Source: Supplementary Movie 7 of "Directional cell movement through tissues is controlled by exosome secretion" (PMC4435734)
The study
The authors use HT1080 human fibrosarcoma cells to ask what part secretion from late endosomes, including the release of small vesicles called exosomes, plays in cell migration, in chick embryo tissue and in culture dishes.

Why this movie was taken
It is a fast-frame-rate recording to follow a secretion probe while the cell edge moves. An HT1080 cell, with no knockdown described, transiently expresses pHLuorin-CD63: a pH-sensitive GFP inserted in the first extracellular loop of CD63, a marker of multivesicular endosomes and exosomes. The GFP is quenched at acidic late endosomal pH and bright at the neutral pH outside the cell. Cells were plated on glass-bottom dishes coated with fibronectin (1 µg/ml) and filmed at 37 °C by widefield epifluorescence (40x/0.60 objective). Single greyscale panel, brighter means more signal; thicker regions can also look brighter. One frame every 6 s for 20 min (201 frames). No clock or scale bar is printed in the frames.

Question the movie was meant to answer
Where in the cell and around it is pHLuorin-CD63 signal found, and how does it change over time relative to movements of the cell edge?

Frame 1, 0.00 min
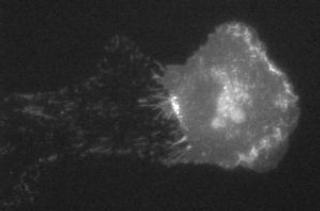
This fibrosarcoma cell appears polarized and ready to crawl, with a broad front facing away from a trail of CD63-bearing material left on the fibronectin. In a migrating cell of this kind, actin assembly pushes the front forward, integrin adhesions grip the fibronectin, and contraction frees the rear. Multivesicular endosomes carry CD63 on their membranes and internal vesicles; when they fuse with the plasma membrane, those vesicles are released as exosomes. The probe is quenched in acidic endosomes and brightens at neutral pH, so the movie can ask whether exposed CD63 appears before, during or after edge movements.

At this moment CD63 is already on the surface, seen as an even haze over the cell body. It is concentrated in irregular bands at or just inside the front, probably ruffles or folds where membrane stacks up, though secreted material caught beneath the cell could look similar. On the lower flank a dim sheet, probably a lamellipodium, already extends beyond its band. The strongest signal of all is a patch at the rear margin, where retraction fibres splay out. The streaks and puncta beyond them suggest the cell has come from there. With a brighter version of this probe, puncta left behind HT1080 cells lacked a plasma-membrane marker and matched exosomes (PMC7190671), so exosomes are likely here too, with some fibre membrane. The granular cluster beside a dimmer area, probably the nucleus, must include weakly acidic or biosynthetic compartments, helped by cell thickness; its two round bodies may be macropinosomes or swollen endosomes. One frame cannot show fusion.

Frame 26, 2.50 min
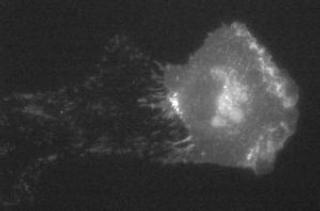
The cell is remodelling its front without gaining ground: the leading edge pushes out in places and pulls in elsewhere, while the rear stays anchored by its retraction fibres. Along the upper front, the CD63-rich band at first lies close to the margin; by about 0.8 min a thin, dim sheet, probably a lamellipodium, extends beyond part of it, and the band then broadens. The lower flank does the opposite. It begins with a dim sheet beyond its band; from about 0.8 min that sheet wrinkles and withdraws, and by 2.5 min the band has broken into several folds spread through what remains of it, under an increasingly angular edge.

This reshaping within tens of seconds favours mobile ruffles, where folded membrane stacks surface CD63, over material secreted and fixed beneath the cell, though some could lie there too. The trail, by contrast, holds its pattern, as expected of deposits stuck to fibronectin. The perinuclear cluster and its two round bodies persist, and no abrupt new punctum clearly marks fusion, so the changing front signal cannot be read as exosome release.

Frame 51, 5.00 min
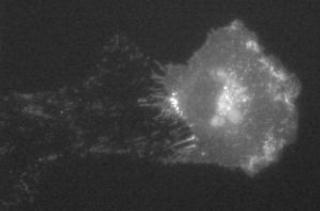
The cell keeps cycling its front through protrusion and folding with almost no net advance. On one flank, the angular, folded margin relaxes by about 3.3 min into a smooth, rounded, dim sheet, probably a thin lamellipodium driven by actin assembly. By 4.2 min a spike projects from its corner, and by 5 min the margin there is angular again, with CD63-rich folds close to the edge. Such a sequence fits a sheet that fails to hold its grip and buckles back into ruffles. On the other flank, the band loosens around 3.8 min as a small lobe pushes out, then sharpens again.

The dim sheet carries only about half the signal of the flat surface behind it, or less, so protrusion itself does not require local brightening; thinness, with little out-of-focus light, probably accounts for part of the difference. CD63 bands were already present behind it, however, so earlier secretion there cannot be excluded. The rear fibres and trail barely change, suggesting the rear is still adherent and has not released to let the body move.

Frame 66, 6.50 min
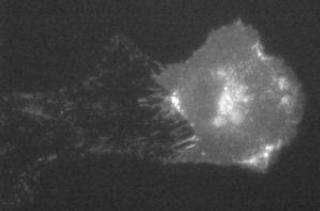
The cell's front is spreading at its centre while both shoulders fold up. In the central front, a smooth, dim rim, probably an actin-driven lamellipodium, grows slightly outward from about 5.8 min. The CD63-rich folds that had reached the margin shrink into two clumps, left behind as the edge moves out beyond them. The clumps stay nearly in place rather than flowing rearward, which could suit material secreted under the cell, but they keep changing shape, which fits collapsing ruffles better than deposits fixed to fibronectin.

On the lower flank, the edge first rounds out around 5.5–6.0 min. From about 6.2 min it draws into a sharp corner, and CD63 condenses into a bright band along the now concave margin. The opposite flank similarly ends with a bright notch beside a dim lobe. CD63 signal therefore sharpens as these edges buckle or withdraw, probably because surface membrane is being stacked: on the lower flank the peak rises by about a quarter while the total signal there hardly changes. Fresh secretion could add to it but is not resolved here. The rear fibres and trail largely hold, so the cell is still reshaping more than translocating.

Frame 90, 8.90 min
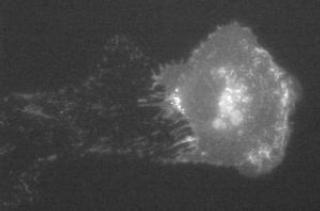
The cell swaps protrusion between sectors of its front: new sheets emerge where the edge had buckled, while the earlier central sheet fails. On the lower flank, a dim lobe, probably a fresh lamellipodium, appears beyond the CD63-rich band by 6.9 min and spreads around the corner as the band loosens into patches. The central rim meanwhile becomes jagged and is lost by 7.7 min, leaving CD63 folds at the withdrawn margin. From about 8.1 min, a small lobe then pushes out beyond that central band.

In both places, CD63 enrichment precedes renewed protrusion. That order would fit secretion supplying membrane or adhesive exosomes, but withdrawal first stacking surface membrane into ruffles explains it equally well, and no discrete fusion is resolved. By 8.9 min the bands join along much of the front with little net advance. One rear corner draws in slightly between its retraction fibres, suggesting limited retraction while the rest holds.

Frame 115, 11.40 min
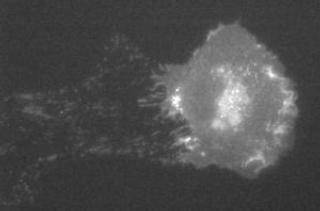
The cell runs another protrusion-and-folding cycle, now across most of its front. The central lobe enlarges to about 9.7 min while a second dim sheet emerges beside it, and together they form a nearly continuous rim, probably lamellipodium, as the CD63 band behind them thins and breaks up by 10.2 min. A sharp CD63-rich line then curls along the central lobe's margin at 10.6 min, and by 11.4 min the sheet has withdrawn into thick folds. Here brightening follows protrusion and accompanies collapse, which favours stacking of surface membrane.

The lower flank is out of phase: its lobe is lost by 9.7–10.2 min as CD63 gathers at the margin, and a new sheet spreads beyond it by 11.0 min. It then narrows to a point, leaving a curved CD63-rich ridge inside, perhaps a ruffle starting to form a macropinocytic cup.

At the rear, some lower fibres shorten into a bright clump and the nearby side edge becomes scalloped, suggesting local contraction or partial release. The trail stays fixed, and no discrete fusion is resolved.

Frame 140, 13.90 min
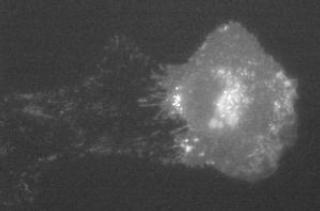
The cell runs another cycle with the front's sectors out of step. The upper front builds a dim sheet, probably a lamellipodium, by 12.2 min that rounds out at 12.6, then becomes jagged and withdraws, leaving CD63-rich folds and puncta at the margin by 13.9 min. The lower flank does the reverse: its pointed edge draws back into a sharp CD63-rich line along the margin at 12.2–12.4 min, and from 12.6 min a new lobe spreads beyond it.

As that lobe grows, the line breaks up into a faint mesh. Deposits fixed to fibronectin should not disperse this way, so folded surface membrane unfolding or flattening is more likely. CD63 enrichment again precedes protrusion here, which is compatible with a secretory contribution, but it also follows withdrawal, and no discrete fusion is resolved. The earlier curved ridge flattened without visibly sealing, weakening the macropinocytic cup idea.

At the lower rear, the clump separates into puncta and, at 12.7–13.2 min, a small ring that closes into one compact bright spot by 13.9 min. This may be membrane folding up as fibres are pulled in, or a cup taking membrane and deposited exosomes back into the cell, as HT1080 cells can do (PMC7190671); whether it sealed cannot be told. Most fibres hold, so the body still barely advances.

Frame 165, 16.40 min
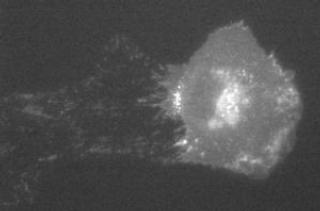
The cell again alternates protrusion and folding between sectors of its front, this time with a slight advance at the centre. There, CD63-rich folds condense into a tight band by 14.3 min while a dim sheet, probably a lamellipodium, starts beyond them; it becomes a smooth rim by 15.2 min as the band contracts to a patch. The patch stays nearly in place, which could suit secreted material under the cell, but its inner pattern keeps changing and it gradually weakens, so ruffled surface membrane remains likelier.

The lower flank's lobe withdraws by 15.2 min, gathering a CD63-rich line along its margin. A new sheet extends past this line from 15.6 min, and the line splits into ridges that fade. CD63 enrichment thus precedes protrusion in both sectors, but withdrawal came first on the lower flank, so secretion and stacking remain inseparable without a resolved fusion event.

By 16.4 min the upper shoulder is spiky and folded. The rear fibres largely hold, still limiting translocation.

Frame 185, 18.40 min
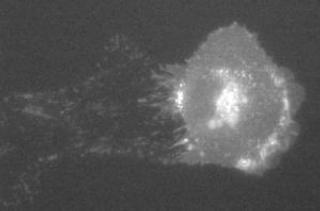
The cell turns a withdrawn front into a nearly continuous new protrusion. In the upper and central front, the earlier rim is lost as CD63 gathers at the margin from 16.7 min, forming a sharp line along the withdrawn edge by 17.4–17.6 min, when the edge is farthest back. A dim sheet, probably a lamellipodium, is already showing beyond the upper part of that line at 17.7–17.8 min and broadens along it by 18.4 min, while the line sits slightly farther back and stays bright. The reversal from withdrawal to protrusion thus takes only some 10–20 s. CD63 enrichment comes before protrusion, as a secretory contribution would predict, but withdrawal again came first. Between 16.0 and 17.6 min the peak signal rose by about a half while the total in these sectors rose by no more than about a tenth, so stacking of surface membrane explains most of the brightening and leaves room for only modest delivery.

On the lower flank, the pointed sheet rounds and folds by 17.1 min, then new lobes spread beyond its CD63 band from about 17.7 min. At the lower corner, CD63 curls into a small ring by 18.1 min and becomes a compact bright clump, perhaps a curled ruffle or macropinocytic cup, though sealing is not visible. Most rear fibres and the trail persist, so this renewed spreading still does not carry the body forward.

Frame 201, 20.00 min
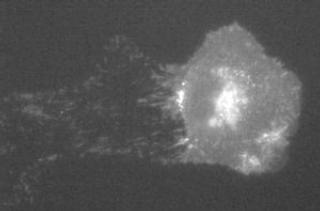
The cell consolidates its upper front instead of folding it straight back, though the central margin slips back a little between about 18.8 and 19.6 min. The CD63 line behind the new sheet breaks into fragments by 18.7–18.9 min and is nearly gone by 19.5 min. The upper sheet, meanwhile, keeps a mostly smooth, rounded margin. It brightens from roughly 0.6 of the body surface to match it by 20 min, probably because folds flatten into it and the sheet thickens. Exosomes stuck to fibronectin should have stayed as a fixed line; CD63 delivered into the plasma membrane by fusion could have spread sideways, so secretion remains possible, though the total signal in this part of the front fell slightly as it spread.

The lower flank still ruffles: its band curls into a looped fold by 19.5 min, then becomes an oblique ridge, while a dim lobe spreads around the lower corner. The ring there loosens into puncta without leaving a clear vesicle, weakening the macropinocytic cup reading.

The rear fibres and trail persist to the end. CD63 enrichment has repeatedly preceded protrusion, but often after withdrawal, and without a resolved fusion event its source stays open.

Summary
This fibrosarcoma cell kept a front-rear polarity but hardly moved. In crawling cells, actin assembly extends a thin lamellipodium, integrins grip the fibronectin, and contraction releases the rear. Here the front repeatedly protruded, failed and folded. The central front spread at about 6.5 min and was lost by 7.7 min; a second rim, broad by 9.7 min, collapsed into thick folds by 11.4 min. The lower flank cycled on its own schedule, only loosely opposed to the rest. At 17.4–18.4 min a withdrawn front carrying a CD63-rich line grew a new sheet, and by 20 min that sheet was mostly smooth and the line nearly gone.

The CD63 bands shifted and dispersed within tens of seconds, as membrane ruffles do. Across seven withdrawals measured, the peak signal rose by roughly 20–50% while the total in that part of the front changed by about a tenth or less, so most brightening was existing surface signal being gathered up. Modest delivery of new CD63 fits within that margin. Retraction fibres mostly held the rear, with limited local retraction by 8.9–11.4 min, and the trail behind stayed fixed, which probably explains why protrusion did not become translocation.

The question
The movie answers where the signal is clearly, but timing only partly and source hardly at all. CD63 signal lies over the cell surface, in changing bands at or just behind the front, in a perinuclear cluster, at the rear margin, and in a fixed trail (0, 5, 11.4, 16.4 and 20 min). Bands sharpened as edges withdrew (6.2, 7.7, 11.4 and 17.4 min), peaked near the turning point, and were present before a sheet extended beyond them (6.9, 15.2–15.6 and 17.6–17.8 min), then commonly thinned or broke up. On average the edge was withdrawing about a minute before the peak and advancing 0.2–0.4 min after it, though the association is weak. CD63 enrichment therefore often precedes protrusion, but withdrawal precedes the enrichment, and neither secretion nor a causal role is shown. Missing fusion events are not evidence against secretion: a brief flash among moving folds could not be told apart, and tracking fusion with this dim probe in widefield is known to be limited. With a brighter dual-colour version, confocal imaging of HT1080 cells showed endosomes fusing at protruding edges, with CD63 often appearing before protrusion (PMC7190671).

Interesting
A CD63-rich patch, the strongest signal at the start, persists at the rear margin and moves slightly inward between 0 and 20 min, where the cell meets its fibres and trail. It may be folded membrane, exosomes the cell has moved over, or a site of continuing release. I am confident it persists, but not of its identity. Imaging it with a general membrane dye in TIRF, with and without Rab27a knockdown, would help. Nearby, a small ring at 12.7–13.2 min closed into a bright spot by 13.9 min, possibly re-uptake of membrane or deposits; a pH-insensitive tag on CD63 would show whether it was internalised and acidified.

The perinuclear cluster stays visible despite acid quenching and brightens by about a fifth relative to the surface. The larger round body merges into or is hidden by the cluster by about 14 min, while the smaller resolves into a pair that lasts to the end. Weakly acidic endosomes or newly made probe are possible; confidence is low, since thickness, focus and unequal bleaching contribute. Ratiometric pH imaging and bafilomycin could test this.

The lower flank is farthest back at about 2.7, 6.5, 10.0, 12.4, 15.3 and 17.9 min, suggesting a local actin-adhesion cycle of roughly 3 min. Confidence is good that it recurs, low that it is truly periodic. Edge kymographs with actin, paxillin and a membrane control would test this and separate folding from CD63 delivery.

